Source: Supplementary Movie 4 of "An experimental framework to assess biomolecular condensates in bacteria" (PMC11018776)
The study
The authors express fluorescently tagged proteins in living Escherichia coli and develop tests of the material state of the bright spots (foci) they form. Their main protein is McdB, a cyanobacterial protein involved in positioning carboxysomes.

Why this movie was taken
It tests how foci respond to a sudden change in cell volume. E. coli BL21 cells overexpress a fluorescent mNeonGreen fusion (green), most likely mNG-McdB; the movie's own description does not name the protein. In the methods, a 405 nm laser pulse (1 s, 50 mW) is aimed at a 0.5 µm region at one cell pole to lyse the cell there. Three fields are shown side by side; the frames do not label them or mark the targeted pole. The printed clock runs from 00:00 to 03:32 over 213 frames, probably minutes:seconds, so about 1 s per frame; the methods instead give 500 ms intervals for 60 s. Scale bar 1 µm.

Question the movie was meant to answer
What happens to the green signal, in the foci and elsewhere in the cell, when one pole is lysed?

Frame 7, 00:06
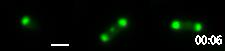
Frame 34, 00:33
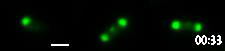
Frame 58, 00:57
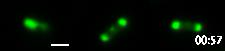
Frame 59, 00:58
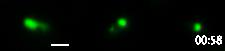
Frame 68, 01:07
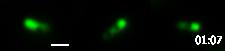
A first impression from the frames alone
Delayed second event: far patch fills abruptly before the focus stretches. After about 28 s of very faint refilling, signal toward the lost pole jumps within two or three seconds, and the focus stretches only afterwards (about 00:38 to 00:48). Dissolution driven only by a depleted pool should start when the pool falls, at 00:06, and progress smoothly outward from the focus. The order suggests a separate trigger that acts on the whole cell. Candidates are collapse of membrane potential and a cytoplasmic pH shift, a late envelope failure, or nucleoid rearrangement opening a path. All of these are guesses. A physiological trigger would mean the assay tests more than dilution.

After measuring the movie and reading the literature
One laser-hit cell changes 28 seconds late
In one of three bacteria hit by a laser at one end, the glowing protein droplet at the other end stayed compact for about 28 frames (about 28 seconds by the movie clock) and then, within a single frame, began to move and spread along the cell.

What cannot be tested comes first: the movie has no membrane dye, phase contrast or DNA channel, and only three cells, so the cause of the event below is open.

A laser pulse at one pole is meant to open an E. coli cell; the question is whether the protein focus at the other pole disperses. The first reader saw the left cell do this in two steps and proposed a trigger separate from loss of the soluble pool.

The two steps are real, in 1 of 3 cells. At frame 7 the targeted pole goes dark. Until frame 34 the surviving focus stays compact and the dark end refills slowly. Then the far zone goes from 10 to 16, 23, 26 and 30, and the centre of mass jumps 0.9 px in one frame after creeping at about 0.06 px per frame. The other panels do not change then, and a simple change of frame interval would not give rate ratios from 4 to 58. Drift or refocusing in that field alone is unlikely but not excluded.

The order is not as claimed. In frame 35 itself the focus loses intensity, its centre moves, and signal withdraws from the intact pole. Only obvious elongation comes later, around frame 42.

Several measurements limit the reading. The left focus had already shifted about 0.6 px, and the signal behind it had dropped, at the pulse, so the cell was not untouched during the wait. The right cell spreads at once with no late step. The middle cell also starts at once; its step 12 frames later moves signal from the midcell spot toward the lost pole while focus and back edge stay put, so it is not a second example. No signal is seen leaving the cell. Brightness is not photometric.

My preferred account of the left cell (inference, about 50%) is bleaching first and envelope failure later, which the first reader listed as one guess. Its argument against dilution is weak, because darkness after the pulse may be bleaching and not loss. Simple pH or salt shifts do not fit easily, since McdB dissolves at higher pH and salt.

The paper reports dispersal and treats lysis as immediate. Fig. S1e appears to show the middle cell; Fig. S1f has points every 50 s. The left cell's wait is not mentioned in what I read. Variable envelope failure in E. coli is known (PMC3869158); what is left is one delayed, abrupt condensate dispersal. Many cells with a permeability dye, aligned to the break, would show whether it is more than one cell's accident.

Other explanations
1. Permeability or ion change without an open hole (depolarisation, pH or ion shift): fits signal retention. Against: purified McdB condensates dissolve at HIGHER pH and HIGHER KCl, while leakage would be expected (inference) to lower K+ and not raise pH much. Loss of crowding would act the right way. About 20%; overlaps with the favoured account.
2. Nucleoid rearrangement opening a path: the middle cell's midcell spot gives way to a patch nearer the lost pole (9-13 px zone 67, 64, 58; 14-18 px zone 45, 61, 66 at frames 70-72), and foci are nucleoid-excluded (Fig. S1b). Movie 5 shows mCherry-McdB spreading as nucleoids compact, but over minutes. No DNA channel here. About 12% as the primary trigger in the left cell.
3. Stage drift or refocusing in the left field: both flanks move the same way (back edge -2.53 to -2.16 px), but 0.4 px of drift cannot raise the far zone threefold in four frames. No independent marker in that panel to test it. About 8%.
4. Change of frame interval or a cut in the left panel alone: unequal rate ratios argue against a pure interval change; a cut is not excluded but would not explain sustained faster rates. About 6%.
5. Hidden second pulse: should darken its target; the lost pole brightens. About 3%.
6. Codec or per-frame contrast alone: does not explain centroid and fraction changes sustained over more than ten frames. About 1%.

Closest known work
NEAREST: PMC3869158 (opened): single E. coli under hypo-osmotic shock lose GFP by slow leakage over 10-20 s, by sudden plume, or partly with retention. Same: variable envelope failure, partial retention. Differs: osmotic shock, freely soluble GFP, no condensate. What is left as new: one cell in which dispersal of a condensate starts abruptly, tens of seconds after a laser hit.
PMC11018776 (source, opened): same cells and dispersal; no delay described.
PMC13420454 (preprint, opened): antimicrobial peptides give abrupt E. coli shrinkage, inner-membrane permeabilisation and ribosome/DNA mixing; in one class cytoplasmic protein stays inside the outer membrane. Differs: peptides, about 1 min sampling, no condensate.
PMC10554743 (opened): McdB condensates dissolve at higher pH and salt in vitro; no lysis.
PMC5966378 (opened): bleaching one E. coli pole with dynamic polar complexes and following exchange between poles. Similar to the slow first phase; no break.
I found no paper on delayed condensate dispersal after a laser hit (searches 17, 18, 22-24, 29-31; openly licensed papers only).

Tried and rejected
The first measuring box for the left cell stopped at x = 48 and cut through the lost pole, and two axis scripts failed on misplaced focus boxes; redone in a check. Displayed total intensity was dropped as a measure of protein. A whole-file splice was rejected (other panels steady) and a pure frame-interval change judged unlikely. The claimed order, patch first and focus only later, was rejected. My first draft counted the middle cell's step as a second late break of the same sort; withdrawn, because its focus and back edge do not change at the step. Supplementary Movies 3 and 5 offered no laser control.

